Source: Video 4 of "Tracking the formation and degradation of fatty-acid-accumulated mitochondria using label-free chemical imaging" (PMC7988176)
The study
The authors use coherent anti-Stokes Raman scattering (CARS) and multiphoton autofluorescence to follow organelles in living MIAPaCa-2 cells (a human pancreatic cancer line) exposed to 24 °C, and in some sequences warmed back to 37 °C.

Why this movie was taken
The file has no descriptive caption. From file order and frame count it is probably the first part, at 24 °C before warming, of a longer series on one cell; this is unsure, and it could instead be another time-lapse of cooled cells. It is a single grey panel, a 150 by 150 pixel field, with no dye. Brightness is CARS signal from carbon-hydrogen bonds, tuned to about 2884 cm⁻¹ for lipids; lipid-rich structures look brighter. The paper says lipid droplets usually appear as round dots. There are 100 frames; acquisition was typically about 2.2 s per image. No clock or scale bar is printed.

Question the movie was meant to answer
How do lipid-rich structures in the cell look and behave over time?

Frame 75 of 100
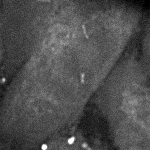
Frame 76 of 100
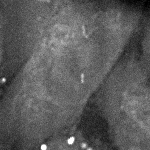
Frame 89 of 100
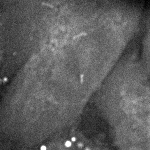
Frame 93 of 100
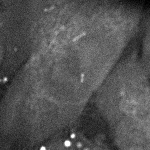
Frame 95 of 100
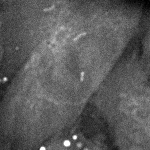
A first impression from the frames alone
The upper rod folds like a hairpin, passes through a three-armed shape and swings onto a new axis without breaking. Seen: the rod is hooked in 76-77, shows three short arms in 80-83, is an arch across the cell in 85-88, and is a straight shaft at a steep angle to its old axis by 91-93. The hooked inner tip stays nearly in place while the other end comes to lie toward the left flank. Inference: a hairpin drawn out by a local pull on the free end, with the inner tip held, gives this order of shapes better than uniform drift does. Established: ordinary rod-shaped walled bacteria and solid lipid crystals resist such tight folding, so the event argues against both for this rod. Open alternatives are a transient side branch, brief contact or fusion with a dim tubule on the left, a linked droplet chain, or motion during the scan.

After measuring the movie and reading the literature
A lipid-rich rod reorients through a Y shape
In one cooled cancer cell, one lipid-rich rod about 3 micrometres long kinks, looks like a small Y for a few frames and comes out straight on a new axis at about the same total length; the source paper already shows this event and calls it mitochondrial fission and fusion.

The mechanism is untested: nothing in this movie shows membrane continuity, a motor or a track. What stands is one event (1 rod, 1 cell), and it is already in the source paper.

Frames 71-95 show a rod about 15 px long that kinks near its lower end in frame 76, reaches 113° by 78, looks three-armed in 79-83, is an arch in 84-88 and nearly straight on a new axis from 90. Field drift is 0.4 px or less, and the lower right tip stays within about 2 px until 88. The sequence the first reader described is there.

The arms trade length. From frame 79 to 83 the upper arm shortens from 6.9 to 1.5 px and the left arm grows from 4.2 to 8.8 px, while the foot stays near 4 px and the sum stays at 14.3-15.9 px. The evidence for a true Y is uneven: firm in frame 80 (33 BIC units over a kink; 0 of 12 simulated kinks match it), slight in 79, 81 and 82, and against it in 83. Skeletons show three ends in 80-82.

The first reader's hairpin is disfavoured, not excluded. In frame 80 it would need 21-22 px of contour and a doubled arm about twice as bright; the left arm is 1.03-1.29 times the others in 80-82, below the simulated range for doubling. But frame 79 fits a fold-back path best by 10-11 units, and CARS brightness may depend on orientation.

Two readings remain. Either the rod breaks at the kink and the longer piece slides past the short one and rejoins, or an unbroken tubule feeds one arm into a new side arm. No complete gap is seen, though the signal dips lower in 79, 82 and 83 (0.51-0.56 of median) than before the event (0.60-0.69). Rods in Video 3 meet and overlap side by side, which makes sliding plausible. Integrated signal rises through the event for an unknown reason.

Fig 4A shows this rod at 156.2-200.2 s, frames 71, 77, 80, 86 and 91, labelled 'Mitochondrion fission and fusion'. Paired fission and fusion, three-way junctions, tubule extension and cytoskeletal bending are known for mitochondria. Bending does speak against a rigid crystal or walled rod, but identity rests on labelling in other cells. The same turn was seen in 0 of 4 other movies, mostly from sampled frames. The residue is a modest caution: the movie behind the published panel does not itself show a clear break.

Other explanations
1. Hairpin of one unbroken filament (first reader), about 15%. For: one tip nearly fixed; kink precedes Y; frame 79 fits a fold-back path best by 10-11 BIC units (though that path is about 23 px long); frames 81-83 are also fitted about as well, or in 83 better, by a two-segment arch or kink. Against: in frame 80 the fold-back path is 38 units worse than Y; a doubled left or upper arm needs about 21-22 px of contour against about 15; a doubled left arm should be about 1.9-2.0 times as bright as the others (lower 95% limits 1.31, 1.60, 1.58), observed 1.03, 1.15, 1.29 in 80-82; a doubled upper arm about 2 (limits 1.74, 1.31, 1.56), observed 1.18, 1.13, 1.04. The brightness test assumes additive signal; CARS orientation dependence is untested. 2. Separate dim body crossing in projection, about 8%: against, lengths would trade off by chance and no arrival is seen in 76-79. 3. Tilt out of focus, about 4%: does not make a left arm, and the shortening arm does not brighten as the compact rod in frame 12 does. 4. Scan-motion artefact, about 1%: the rod's rows take about 0.1 s (from 10 µs pixels, 400x400) while the shape changes in order over several frames. Bulk drift is excluded. Linked droplets: not tested; the rods can look beaded.

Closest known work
Nearest: PMC7988176 (source; opened, text and Fig 4 viewed): the same event in the same frames, called fission and fusion. New here: only the arm-length and arm-brightness measurements and the note that no complete break is visible. PMC3359327 (opened, passages): HeLa and MEF mitochondria; a branched mitochondrion splits and re-fuses within tens of seconds, fission-then-fusion the most frequent paired pattern; same kind of event, 15 s steps. PMC3486901 (opened, passages): three-way nodes from tip-to-side fusion dominate mitochondrial networks; no such single-rod turn in the passages read. PMC7478960 (opened, passages): thin tubules extend and retract from mitochondria, driven by KIF5B; resembles the growing arm, but the motor is identified there. PMC10008531 (opened, passages): mitochondria bend and fluctuate through cytoskeletal forces; no Y event in the passages read.

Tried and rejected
First fits failed (a check printed nothing, a check ran out of memory) and were replaced by bounded fits. Straight-line fits in frames 72, 73, 90 and 93 show signs of poor minima (BIC differences of 170-390), so comparisons with the straight line are not used there. The fold-back path was not constrained to fixed length. Three-ended skeletons in frame 58 (main) and 29 (Video 5) were not followed up. Tests the mechanism needs that cannot be run here: 3D or faster imaging, a mitochondrial matrix marker for continuity (fission versus unbroken tubule), labelled microtubules with nocodazole (pull). Searches found no paper on exactly this reorientation.

